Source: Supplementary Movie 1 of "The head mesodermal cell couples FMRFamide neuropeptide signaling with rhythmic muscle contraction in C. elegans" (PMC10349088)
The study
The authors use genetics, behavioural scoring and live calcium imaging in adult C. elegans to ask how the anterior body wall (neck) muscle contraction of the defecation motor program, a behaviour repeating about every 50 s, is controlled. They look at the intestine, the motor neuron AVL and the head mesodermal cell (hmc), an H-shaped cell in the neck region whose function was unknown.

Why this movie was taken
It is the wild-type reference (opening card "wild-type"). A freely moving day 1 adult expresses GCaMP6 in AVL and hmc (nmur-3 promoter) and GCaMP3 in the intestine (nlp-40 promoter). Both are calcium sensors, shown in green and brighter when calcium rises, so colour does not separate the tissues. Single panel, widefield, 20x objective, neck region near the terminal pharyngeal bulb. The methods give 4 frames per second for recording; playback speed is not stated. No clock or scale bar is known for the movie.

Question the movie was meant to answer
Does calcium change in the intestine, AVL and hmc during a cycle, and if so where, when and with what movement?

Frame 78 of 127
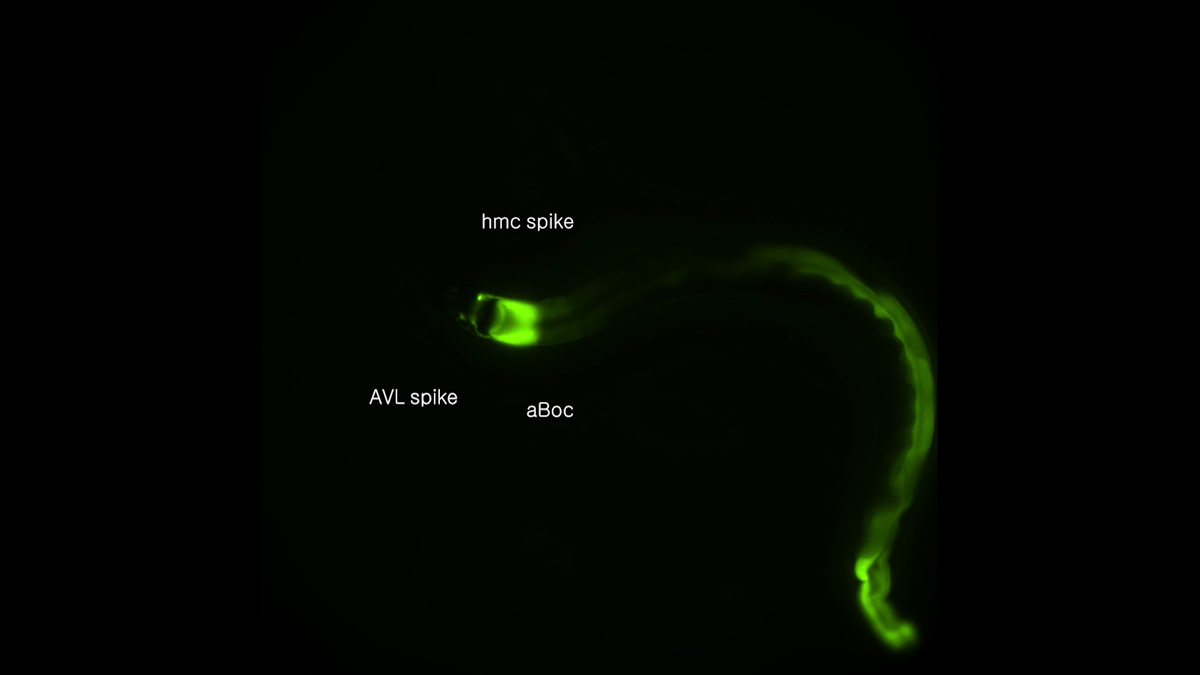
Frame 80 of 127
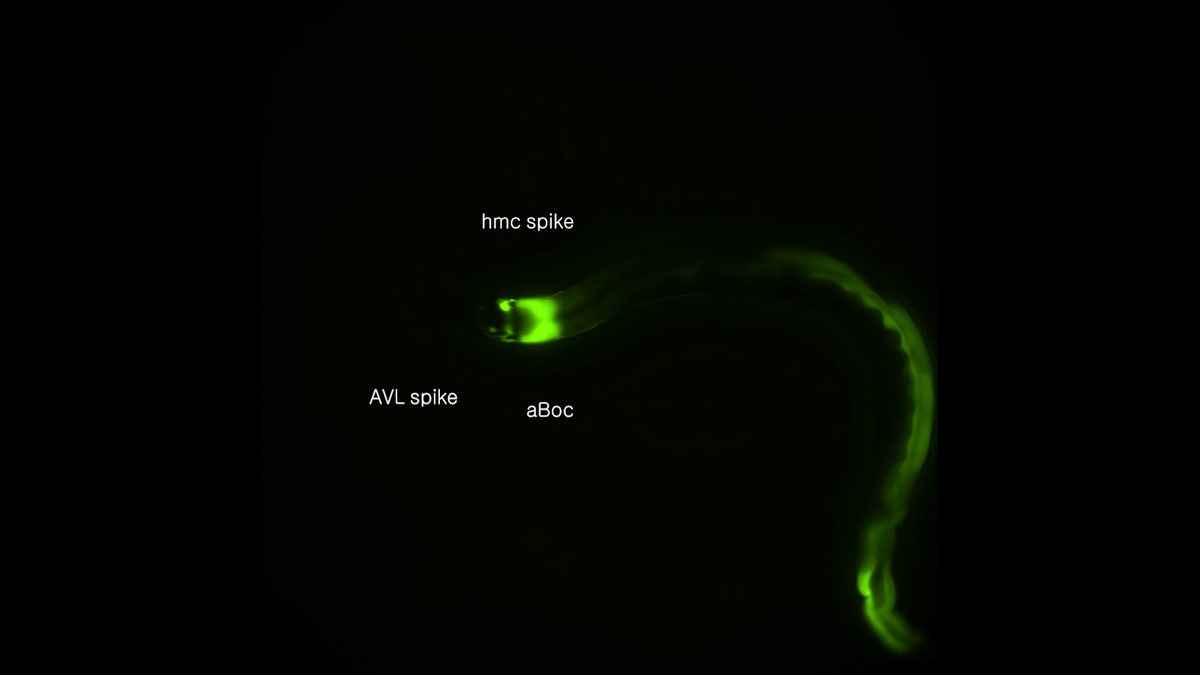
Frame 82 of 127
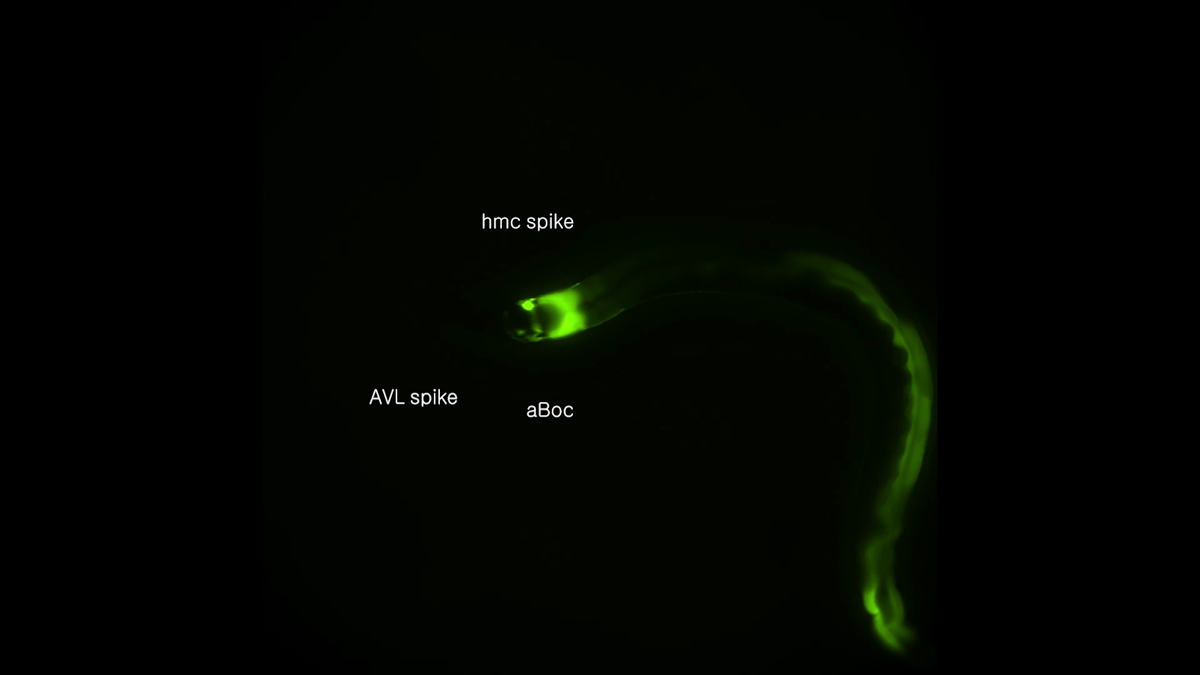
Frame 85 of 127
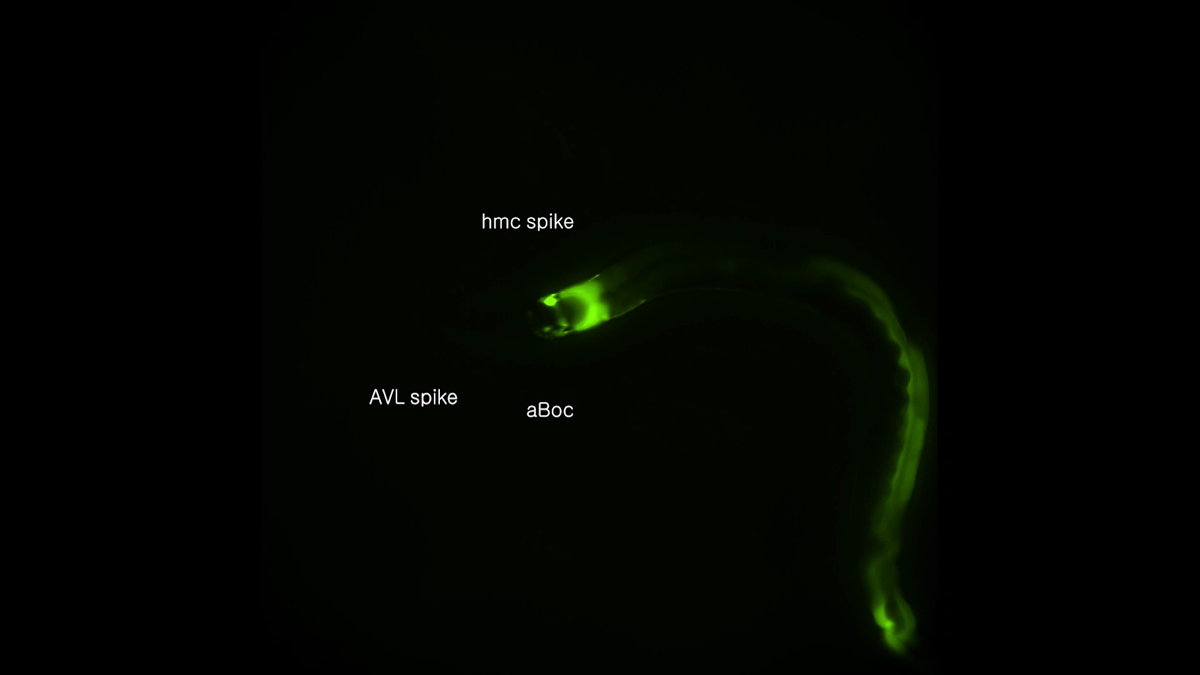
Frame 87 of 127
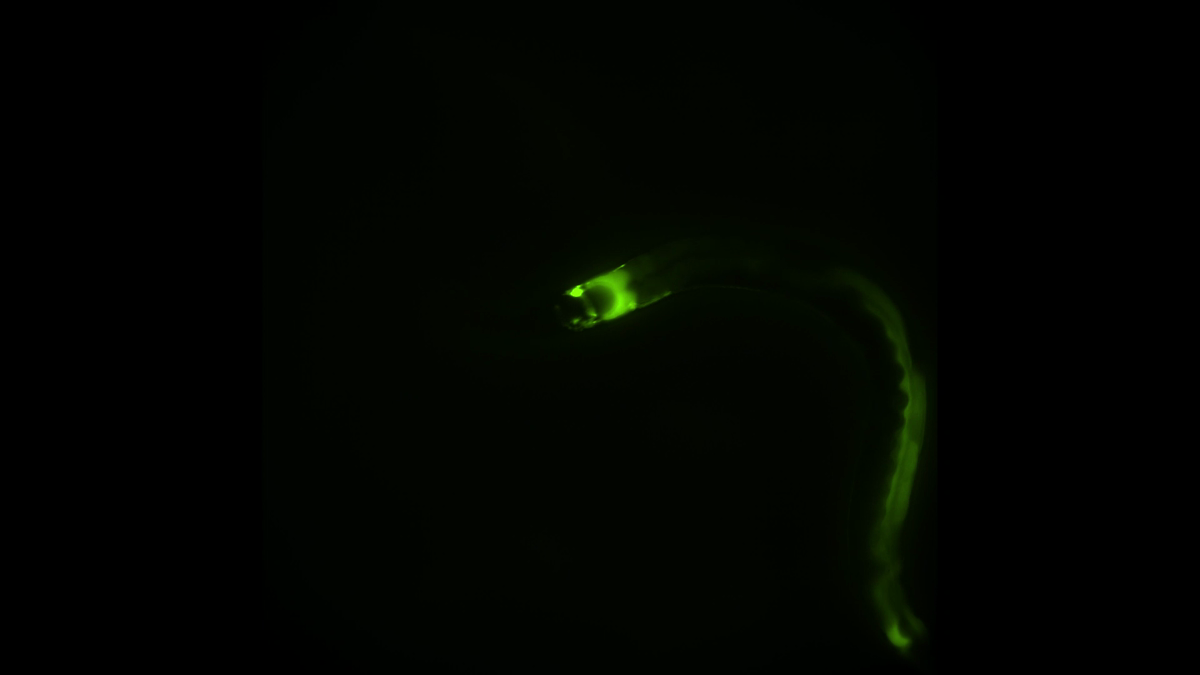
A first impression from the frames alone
Hmc turns on abruptly and then holds a long calcium plateau that outlasts AVL's axon signal. Seen: the hmc body is weak at 76, bright from 78-80, and still has a saturated core at 114, with only gradual shrinkage to 127. The long ventral strand is clearest at 80-83 and nearly gone by about 94. Neck spacing stays short over much of the hmc plateau. Inference: hmc may convert a brief neuronal event into a sustained drive for neck muscle, for example with a regenerative or store-dependent response. GCaMP6 decay and saturation may lengthen the apparent plateau. Movement alone is unlikely, since the body stays bright through several changes of posture and focus.

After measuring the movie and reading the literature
Neck cell stays bright after its nerve trigger
In one wild-type worm the neck cell hmc stayed bright after the nerve fibre of its triggering neuron had faded, a difference the source paper already measured, while nothing shows that this long signal holds the neck contraction.

The head mesodermal cell (hmc) couples the motor neuron AVL to the neck muscles. The reader saw hmc switch on abruptly and stay bright after AVL's axon faded, and proposed that hmc turns a brief neuronal event into a sustained drive.

What cannot be tested here comes first. No movie silences hmc, records voltage, or removes channels from hmc alone, so cause and mechanism stay open.

The hmc part is real. In wild type the soma goes from 11-15 units to 134 by frame 80 and is still 87 at frame 127, about 5 s later if no images were cut. Its top is clipped, but an unclipped hmc arm also persists while the axon fades. A long hmc signal appears in 3 of 3 movies with an hmc spike and not in frpr-17, where AVL fires alone.

The comparison with AVL is weaker. It is clear in 1 of 2 movies where I could make it, and there only against a thin axon. In unc-54, AVL's soma and hmc fall almost together, to 33% and 25% of peak by the end. In frpr-17, AVL's soma is also lit for over 5 s. So the neuronal signal is not brief in the cell body. The general claim rests on the paper: half-decay 9.55 s in hmc and 4.63 s in AVL, plotted in Figs 2, S5 and S6, with flat mCherry controls.

The proposed drive is not supported. Maximal contraction averages 1.7 s and release begins near 2.5 s, while mean hmc calcium is still near peak. In frpr-17 about 18% of cycles show an hmc spike but about 70% show a full contraction. In unc-9 and unc-54 hmc stays lit with absent or weak contraction. My neck measurement is too poor to argue either way. In favour of duration mattering at all, blocking PKA in hmc shortens and lowers the transient and about half of cycles lose a full contraction, but that cannot separate duration from size. Small ectopic spikes led the authors to call activation not all-or-none, and they list channels and stores as untested candidates.

One lead remains: faster hmc decay in unc-54, opposed by normal decay in unc-9.

Verdict: the slow hmc signal is real and already published; the sustained-drive reading is not supported.

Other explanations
1. Sensor decay and clipping make the whole difference. For: hmc is clipped, and AVL and hmc decay alike in unc-54. Against: the unclipped arm persists; half-decay changes with PKA[DN] and npr-23. About 10% as sole cause; very likely contributes.
2. Axon against soma: a thin dim fibre drops out of view sooner than a bright cell body, so the movie exaggerates the contrast. For: AVL somata stay lit over 5 s in two mutant movies; the axon is weak and hit by compression. Against: the paper compares soma with soma and still finds a difference. About 70% as a contributor, about 10% as the full cause.
3. Movement, focus or intestinal glow. For: hmc masked before 78. Against: flat mCherry; the signal repeats in the nearly still unc-54 worm. Under 5%.
4. Muscle activity prolongs hmc calcium. For: half-decay about 6 s in unc-54 against 9.5 s, . Against: unc-9 no-aBoc cycles decay normally, although unc-9 may also alter the route back. About 12%.

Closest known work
PMC10349088 (source, opened): the same effect, quantified; nothing is left as new in the observation. PMC9120479 (opened, passages): AVL fires action potentials about 0.4 s wide and its axon lights with its soma; no hmc match in the passages returned. PMC12377808 (opened, passages): hmc development; cites the source for calcium and contraction. PMC3784516 (abstract only): PKA and calcium influx in defecation motor neurons, a different cell.

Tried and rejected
AVL soma in the main movie: not separable from the hmc ring process. hmc at frame 76: tracker on intestinal rim. First unc-54 AVL window cut off the soma; redone. First unc-54 crop missed the worm; redone. Misplaced frpr-17 AVL reading at 80 (4.0) redone as 38; 118 lost. frpr-17 hmc read 20-29 with one mis-centred 13. Neck length too weak to use. Searches found no independent hmc calcium study.

